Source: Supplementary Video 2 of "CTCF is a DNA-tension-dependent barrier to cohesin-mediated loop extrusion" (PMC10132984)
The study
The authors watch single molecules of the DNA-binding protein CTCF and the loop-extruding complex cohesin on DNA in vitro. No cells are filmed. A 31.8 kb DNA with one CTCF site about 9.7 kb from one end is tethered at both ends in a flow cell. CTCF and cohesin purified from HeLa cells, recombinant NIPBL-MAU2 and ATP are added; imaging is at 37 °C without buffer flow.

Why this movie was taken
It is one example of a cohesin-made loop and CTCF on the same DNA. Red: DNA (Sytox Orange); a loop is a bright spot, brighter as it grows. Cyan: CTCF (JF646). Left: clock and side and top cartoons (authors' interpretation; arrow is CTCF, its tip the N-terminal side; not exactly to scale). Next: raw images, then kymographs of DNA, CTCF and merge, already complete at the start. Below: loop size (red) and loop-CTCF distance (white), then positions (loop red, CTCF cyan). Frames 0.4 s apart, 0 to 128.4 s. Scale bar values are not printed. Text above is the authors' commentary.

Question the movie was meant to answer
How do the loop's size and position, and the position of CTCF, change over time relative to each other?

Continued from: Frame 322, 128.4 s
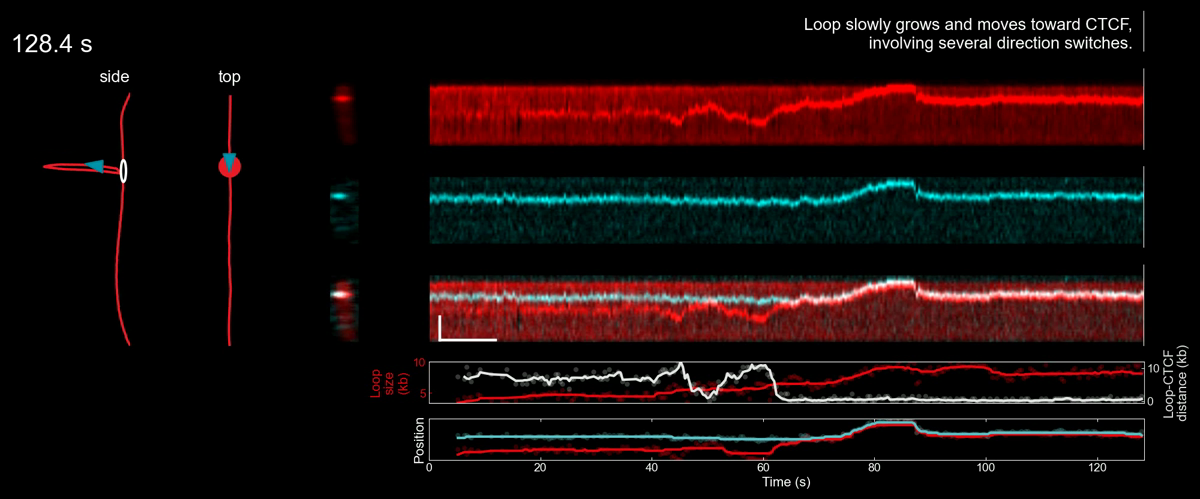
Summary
Cohesin, unlabelled here, holds a DNA loop and changes its size and base position by gaining or losing DNA on either side, while CTCF stays bound, probably at its site. The loop was barely resolved at first, near 3.5 to 4 kb, and became a clear compact spot from about 16 s, reaching nearly 5 kb by 24 s before stalling with CTCF about 7 kb away. It moved away until 45 s, approached to about 1 kb at 50 to 51 s, and retreated to 10 or 11 kb by 60 s, all with little growth. It met CTCF again by about 64 to 66 s, and the two then stayed together. Growth first paused near 6.5 kb, then from about 72 to 84 s the loop grew to just over 9 kb and carried CTCF toward its nearer tether. At about 87.4 s both jumped back, probably because DNA slipped through or out of the loop, which looked much smaller for two frames. The loop settled near 8.5 kb, regrew to just over 9 kb by 97 s, lost about 1 kb, and held just above 8 kb from 104 s to the end.

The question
The movie answers this clearly for relative movement. Before the lasting encounter, CTCF stays nearly still while the loop changes direction, growing only modestly (plots at 49.2 and 80.0 s). Afterwards, loop and CTCF move together, the gap stays near 1 kb or less, and after a pause of about 8 s the loop grows by 2 to 3 kb (80.0 s). They also jump back together (89.6 s) and remain together at 128.4 s. Growth is not continuous, despite the commentary. CTCF did not permanently block this cohesin from its N-terminal side, though it may have paused it. Whether CTCF lies inside the loop or at its base is only partly answered. After the jump, the loop's position implies a short arm of roughly 5 to 7 kb, so CTCF still on its site, 9.7 kb from that end, would lie inside the loop; a CTCF at the tether-side base would have had to move along the DNA. One molecule cannot show how often this happens.

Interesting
First, the loop's base moved several kilobases at 2 kb/s or more with little size change (45 to 64 s), faster than the 0.5 to 1.0 kb/s reported for human cohesin [PMC10132971]. Cohesin may slide, or slip on one side while reeling on the other. The movement is clear, the mechanism uncertain. Labelled cohesin and ATPase mutants or ATP washout after loop formation could test this.

Second, the first close approach reversed within about a second, although the signals overlapped as fully as they did later. The second was followed by a pause and then growth of about 0.3 kb/s, compared with under 0.1 kb/s early on. CTCF contact might be probabilistic, depend on DNA tension or stimulate cohesin; coincidence is equally possible. Many encounters at controlled tensions, with site-mutant and reversed-site DNA, would help.

Third, CTCF and most of the loop survived the sudden jump at 87.4 s, despite an apparent drop to about 6.5 kb that recovered within about a second. Cohesin may slip without letting go, though release from sticking near the tether is possible and the brief dip could be blur. I am moderately confident in slippage, not in the dip's size. Faster imaging would resolve it, side flow to stretch the loop would locate CTCF, and tension measurements with better surface passivation could separate the two causes.

